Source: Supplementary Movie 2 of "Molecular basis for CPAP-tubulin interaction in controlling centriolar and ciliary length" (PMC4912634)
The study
The authors examine how the human centrosomal protein CPAP binds tubulin through its PN2-3 domain (amino acids 319-394), using structural work, purified proteins, human cells and flies. They compare wild-type PN2-3 with point mutants.

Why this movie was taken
It is one of three matching assays with purified proteins (no cells), adding wild-type, F375A or EE343RR PN2-3 to microtubules. Here the added protein is F375A, in which phenylalanine 375, in the C-terminal part of PN2-3, is replaced by alanine. The microtubules are stabilised with GMPCPP, a non-hydrolysable GTP analogue; the tubulin preparations in the study are from pig or cow brain. Microtubules appear orange on a dark background; the fluorescent dye is not stated. Single panel, TIRF microscopy, recorded within 10 min after adding the protein. The frame interval is not stated and no clock is printed. A white arrowhead drawn on the frames points to one microtubule end; its meaning is not explained. Scale bar 10 µm.

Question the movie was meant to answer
What happens to the length and ends of stabilised microtubules over time after PN2-3 F375A is added?

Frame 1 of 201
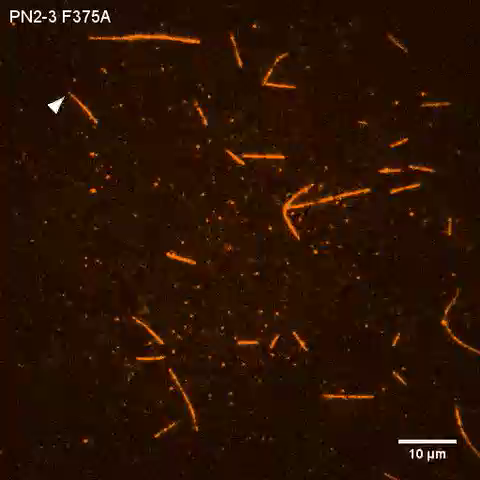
The system is a purified population of microtubules, hollow polymers of αβ-tubulin dimers, seen by TIRF close to the glass. In ordinary microtubules, GTP hydrolysis weakens the lattice and allows rapid shrinkage. GMPCPP is not readily hydrolysed, so these lattices should lose subunits only slowly (about 0.02 µm per minute without added protein in another study, PMC9428548), and any marked shortening would suggest that the added protein is acting on them.

In the authors' structural work, the C-terminal loop-helix of PN2-3 grips β-tubulin on the microtubule's outer face, while an N-terminal helix covers β-tubulin's polymerisation surface, the one exposed at the plus end. F375A weakens the C-terminal grip, so the assay asks whether the mutant can still destabilise microtubule ends.

The polymers are intact: about thirty well-defined filaments lie dispersed, from roughly 2.5 µm to nearly 20 µm long, and the arrowed one is about 7.5 µm. Most are straight, as expected of stiff tubes; the bent and branched-looking ones are probably curved or touching microtubules. Scattered puncta may be short fragments or tubulin aggregates. Nothing distinguishes plus from minus ends, and F375A itself is not visible. Because the protein was added before recording, these lengths are a working baseline, not necessarily the untreated state.

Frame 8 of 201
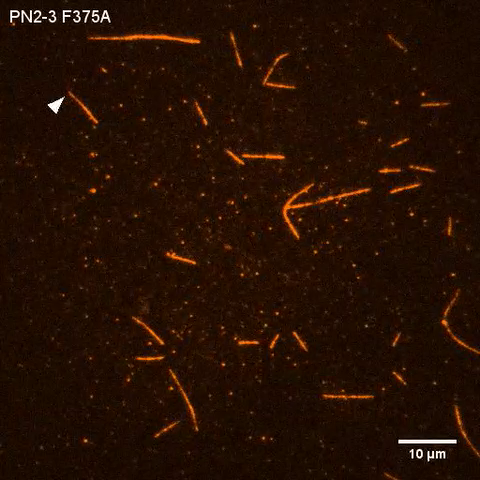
The microtubules hold their length over these first frames: the arrowed polymer is still about 7.5 µm long, with its marked end in the same place, and no filament elsewhere clearly shortens, breaks or detaches. The lattices keep their positions and bends, so they are firmly held on the glass, and any later retreat of a tip can be read as loss of tubulin rather than sliding.

This does not yet show that F375A is inactive. Each micrometre of microtubule contains roughly 1,700 dimers, so a tip could lose several hundred before the change exceeded optical resolution. A GMPCPP lattice also has strong contacts between dimers, so even an active destabiliser would probably remove them gradually from the ends. The absence of breaks gives no sign of severing along the shaft. The changing faint specks are mostly image noise and compression, not evidence of released tubulin.

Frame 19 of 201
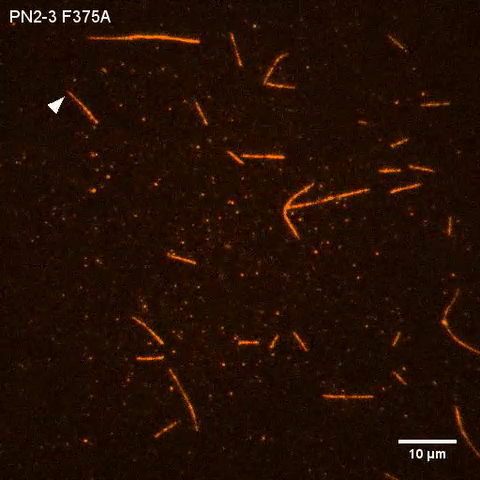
The microtubules still show no measurable loss of tubulin with F375A present. The arrowed polymer keeps both ends in place at about 7.5 µm, and even the shortest filaments, around 2.6 µm, persist, although losing a few hundred nanometres would be most obvious there. Any net loss at a tip is therefore probably below about 0.3 µm, or roughly 500 dimers. The GMPCPP lattice alone could explain this stability, so it cannot be credited to the mutation from this movie alone. In the matching wild-type recording, though, the arrowed microtubule has already lost about 0.5 µm by the same frame, so the assay can reveal destabilisation this early if the frame intervals match.

Many filaments look slightly fainter, but along their whole shafts and without their ends retreating. Bleaching or a small focus change explains this better than disassembly, since subunits leaving the ends would shorten the polymer. The shafts also remain continuous, with no new gaps, so nothing suggests that F375A opens or cuts the lattice wall.

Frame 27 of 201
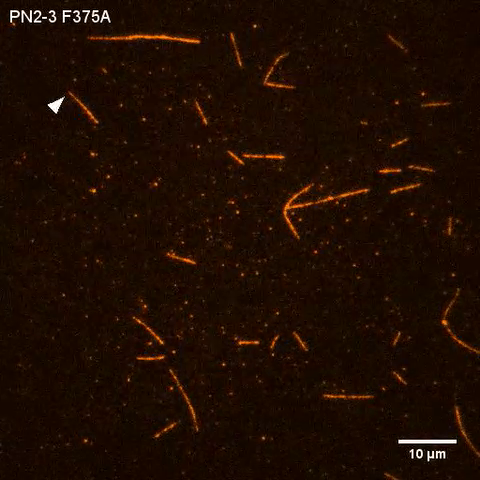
The microtubules still show no measurable net loss of tubulin in the presence of F375A. The arrowed polymer remains about 7.5 µm long, and the filaments near 2.6 µm persist. Its marked tip stays where it began to within a few hundredths of a micrometre, and the field as a whole does not drift, so neither disassembly nor sliding is visible.

Slow dissociation of dimers from the tips could still be going on below the resolution limit. If F375A were removing tubulin faster, the loss should accumulate as a one-way retreat of an end, which has not yet appeared. The shafts are a little fainter and patchier, but no clear gap opens and no pieces separate. Bleaching of unevenly distributed labelled dimers, or focus, probably explains this, so there is still no evidence that the mutant severs the lattice. With the frame interval unknown, this steadiness sets no rate limit and does not separate a weakened mutant from slow GMPCPP-lattice turnover.

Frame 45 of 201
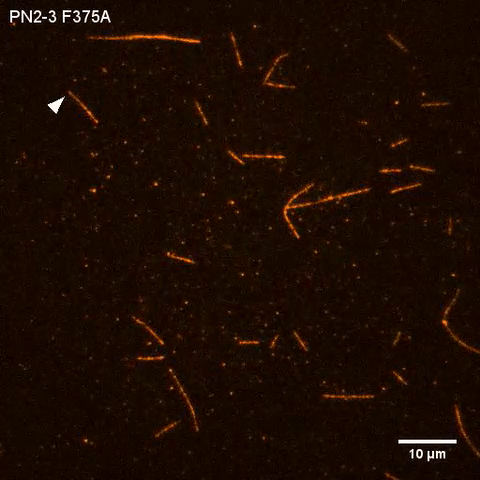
The microtubules still keep their tubulin with F375A present. The arrowed polymer remains about 7.5 µm long, the longest still spans about 19 µm, and the shortest filaments persist. In the matching wild-type movie, the arrowed microtubule has lost about 1.6 µm of 5.4 µm from its marked end by the same frame, and many filaments shorten mainly at one end with slower loss at the other. No such retreat appears here.

Shafts and many of the scattered puncta have dimmed together while the filament ends stay in place. This strengthens the earlier reading of bleaching or a focus change, although some puncta may also have left the glass.

Stable length does not mean that F375A is absent from the lattice. The mutant's N-terminal helix is unaltered, so it may still visit plus ends, but covering that surface does not by itself visibly speed dimer loss; the weakened C-terminal grip probably matters more. Capping alone would also be hard to see here, since no tip is growing for it to block.

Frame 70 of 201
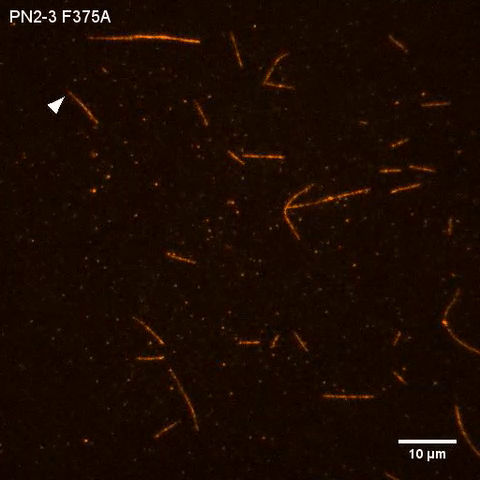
The microtubules still show no measurable loss of tubulin with F375A present, a third of the way through the recording. The arrowed polymer still measures about 7.5 µm. Its marked tip is fainter but reaches essentially the same point, so there is no clear retreat. The roughly 2.6 µm filaments also persist, and the long and curved ones keep their ends.

The filaments continue to fade along their lengths, to a little over half their starting signal. Most of the small puncta fade too, and a minority disappear. That fits bleaching: a punctum probably carries few dyes and can vanish after losing them, whereas a microtubule carries many and only dims. Some puncta could instead have detached from the glass.

No end lengthens either, so nothing suggests that growth is visibly offsetting loss. The simplest reading is that dimers leave these GMPCPP lattices too slowly to resolve, with any help from F375A still below detection.

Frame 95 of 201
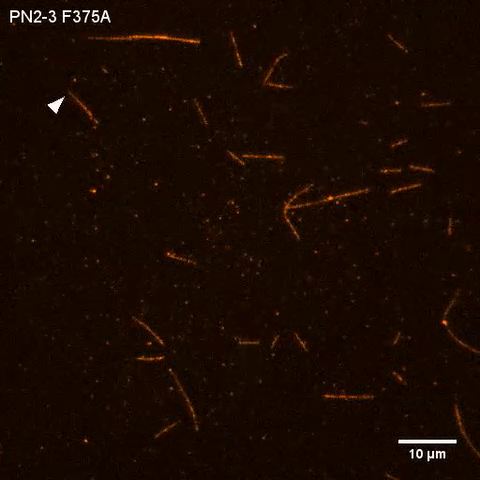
The microtubules still lose no resolvable length with F375A present, nearly halfway through the recording. The arrowed polymer stays close to 7.5 µm. Any retreat of its marked tip is at most about a tenth of a micrometre, too little to separate from the fading of a sparsely labelled end, and the roughly 2.6 µm filaments all remain.

The longest filament adds a small test. One stretch is brighter than the rest, probably because two microtubules lie side by side there or because its tubulin carries more dye. If a second polymer ends at that step and were shedding dimers quickly, the step in brightness should move along the shaft, but it stays in place while the whole filament dims.

By the same frame, microtubules in the matching wild-type movie have lost roughly a fifth of their length on average, so GMPCPP does not by itself protect lattices from an active PN2-3. The steady tips fit a mutant whose weakened hold cannot speed dimer loss, although without a buffer-only recording some of the difference could lie between preparations.

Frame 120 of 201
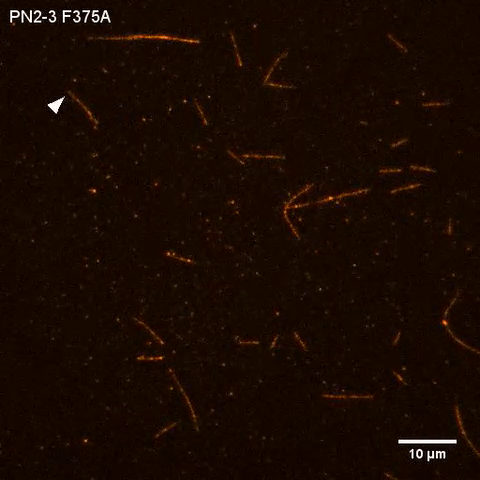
The microtubules keep their tubulin through this interval too, now well past halfway, so F375A still causes no resolvable disassembly. The arrowed polymer's marked tip reaches the same place, and its length is still about 7.5 µm. The shortest filaments also persist.

A few faint ends seem to move by up to about half a micrometre, some inward and some outward. The clearest inward case is one end of a roughly 5 µm microtubule whose shaft has become beaded. Destabilisation should give mostly inward, cumulative movement, so this mixture better fits tips with few remaining fluorescent dimers drifting in and out of detection, although a small real loss at that one end remains possible.

Beading does not imply gaps in the tubulin wall: uneven labelling and bleaching could leave bright dimers on an intact lattice, and no pieces separate.

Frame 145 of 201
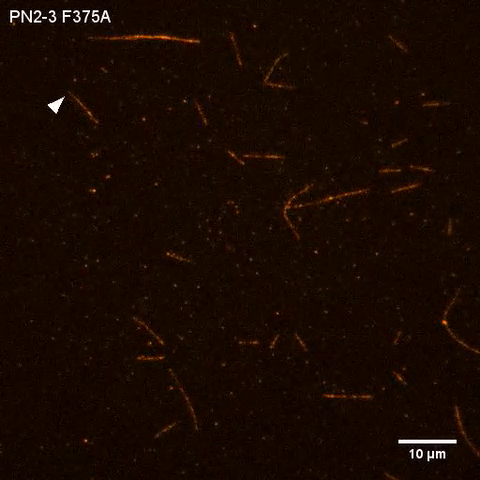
The microtubules still show no resolvable net loss of tubulin with F375A present, nearly three quarters of the way through. The arrowed polymer stays at about 7.5 µm with both ends in place, and the filaments near 2.6 µm persist, though fainter.

The beaded microtubule of about 5 µm, flagged earlier as possibly shortening, gives a mixed answer: its faint end reappears close to its starting point, then fades back to about 0.6-0.7 µm short of it. With no sign of growth elsewhere, the reappearance probably means that the few fluorescent dimers left near the tip are crossing the detection limit, although the new fade could include a small real loss.

Stabilised tips therefore remain steady even as bleaching makes their outlines less reliable. If F375A still reaches the ends, it probably does not hold terminal dimers long or firmly enough to speed their release. Wild-type PN2-3 does shorten comparable lattices in the matching movie, which supports a need for Phe375, provided the two proteins were used at similar dose and quality.

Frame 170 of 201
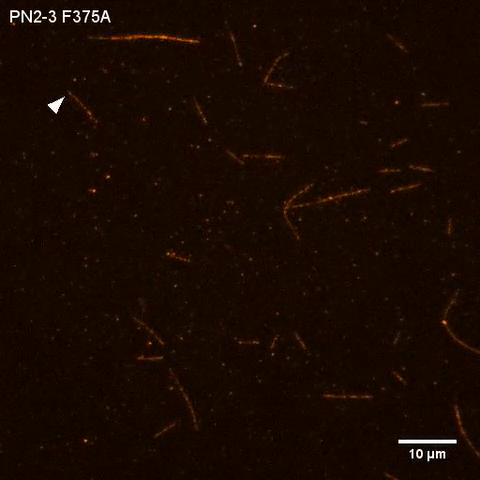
The microtubules still keep nearly all their tubulin with F375A present, and most of the recording has now passed. The arrowed polymer remains about 7.5 µm long with both ends in place, and a well-outlined filament of nearly 9 µm also holds both tips. Two of the shortest filaments, near 2.6 µm, have become faint and speckled but span about the same length, so dye loss fits better than dimer loss. Tips that seem to draw in by a few tenths of a micrometre remain within that uncertainty. The exception is the beaded microtubule of about 5 µm: its faint end now lies about 0.8 µm inside its starting point and has not returned this interval, so slow loss at that one tip is harder to dismiss.

The curved microtubules add a test of the shaft. Bending strains the contacts between dimers, and in other work bent or damaged lattices can be easier to break. Here the sharply bent polymers keep their shape without a gap opening at the bend, so F375A shows no sign of attacking even strained regions, although the GMPCPP lattice and its hold on the glass probably help them resist.

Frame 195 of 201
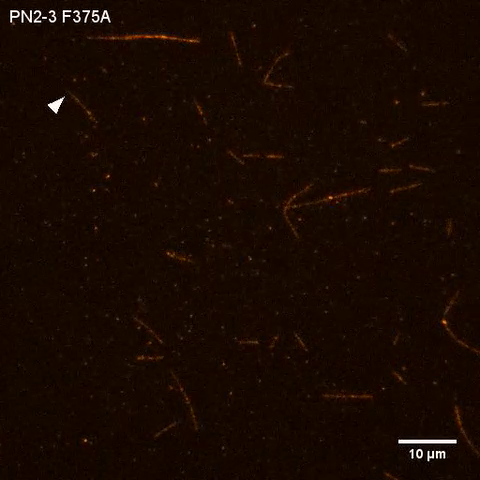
The microtubules reach almost the end of the recording without resolvable net loss of tubulin with F375A present. The arrowed polymer is still about 7.5 µm long, and even the faintest short filaments near 2.6 µm occupy close to their original lengths. Only the beaded microtubule of about 5 µm keeps one end drawn in, by 0.8-0.9 µm.

Several dim shafts, including a slightly bent one of about 12 µm, become patchier and then regain signal at the same sites. Microtubules that had lost dimers would be unlikely to rebuild exactly there, especially with no growth elsewhere, so focus or compression acting on bleached lattices explains this better.

Net loss at clearly outlined ends is therefore probably under about 0.5 µm, or roughly 850 dimers, across the movie. Such stability is expected if losing Phe375's side chain weakens the grip on β-tubulin so much that PN2-3 can no longer draw dimers off the ends or hold released ones out of the soluble pool. Wild-type PN2-3 shortens matching microtubules, so the movie supports little or no destabilisation by F375A.

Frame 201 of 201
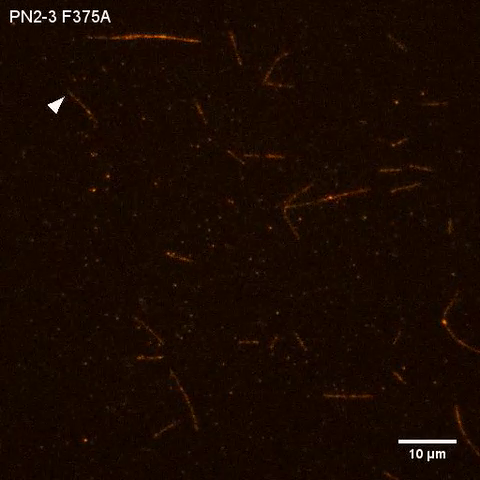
The microtubules end the recording with their tubulin essentially intact: with F375A present, neither end of the arrowed polymer clearly retreats, and it still measures about 7.5 µm. The longest still spans about 19 µm, with its dim stretch reaching the original end, and the short filaments near 2.6 µm remain visible. Because both ends hold, the result does not depend on knowing which is the plus end. In the matching movies the arrowhead marks an end that retreats, so here it probably marks the comparable end that does not.

Any dimer loss that F375A causes is too slow to resolve here, whereas wild-type PN2-3 removes more than a third of total length in its recording and EE343RR about three quarters. EE343RR probably disturbs the N-terminal contact yet shortens microtubules even faster, so covering β-tubulin's end surface is not what drives the loss. The C-terminal grip that includes Phe375 probably is, either by loosening dimers at tips or by sequestering free tubulin so that lost dimers are not replaced. In another study, GMPCPP seeds shrank without free tubulin and were protected by 3 µM of it (PMC11756378). A low dose or misfolded mutant could also leave the ends stable, and the movie excludes neither.

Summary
GMPCPP keeps tubulin dimers in a GTP-like state, so these microtubules lose subunits slowly unless something acts on their ends. In the authors' model, PN2-3 holds β-tubulin's outer face through its C-terminal part and covers the plus-end surface with its N-terminal helix; F375A weakens the first contact. Timing can be given only by frame number, since the interval is unknown (the background says within 10 min of adding protein).

At frame 1 about thirty polymers, roughly 2.5 to 19 µm long, lie held on the glass. Through frames 27 and 95 they keep their lengths and positions while fading along their whole shafts, to about half by frame 95, which fits bleaching rather than dimer loss. By frames 145 and 201 many are dim and beaded, a few ends appear drawn in by 0.3-0.4 µm, and one by 0.8-0.9 µm. The arrowed microtubule still spans about 7.5 µm with its marked end in place, and the longest still spans about 19 µm. No polymer visibly severs, detaches or grows.

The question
After F375A is added, stabilised microtubules keep their length and ends: across 27 filaments the mean length ends at about 97% of its start, and the typical end moves less than 0.1 µm. Frames 1, 27, 95 and 145 show this best, and frame 201 agrees although faint tips are less certain. The arrowed end stays in place, so any loss there is probably below about 0.5 µm. In the matching movies, mean length falls to about 60% with wild-type PN2-3 and about 25% with EE343RR, and their arrowed ends retreat.

The movie answers the descriptive question clearly for marked shortening, but only partly for slow loss, because bleaching blurs the tips. The wild-type comparison shows that PN2-3 can shorten such lattices, and supports a need for Phe375. EE343RR probably disturbs the N-terminal contact yet still shortens them, so the C-terminal grip, perhaps through sequestering tubulin, is the likelier driver. A low dose or misfolded F375A would look the same, and no matching buffer-only depolymerisation movie is available. Elsewhere, GMPCPP microtubules without added protein lost about 0.02 µm per minute (PMC9428548), too little to see clearly here.

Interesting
1. One end of a roughly 5 µm microtubule flickers inward and back until about frame 132, then stays 0.7-0.9 µm short from about frame 145 to the end. This could be slow loss, spontaneous or from residual F375A activity. Confidence is low, since the outer stretch is bleaching, although it keeps only about a tenth or less of its signal while typical shafts keep about a quarter. Polarity-marked microtubules, an oxygen scavenger and a buffer control would test it.

2. A straight microtubule of about 7 µm develops a dim stretch mid-shaft, already evident by frame 145 and deepest near the end. Bleaching of unevenly labelled tubulin is more likely, but local lattice loss is possible. Label-free interference reflection microscopy or electron microscopy would show whether the wall is open.

3. Bright spots persist on a sharply bent microtubule and on a long one while their shafts fade (frames 95 to 201). They could be tubulin aggregates, overlapping fragments or lattice defects that gather protein. I am confident that they persist, not of their identity. Differently labelled F375A and tubulin would show whether the mutant collects there.

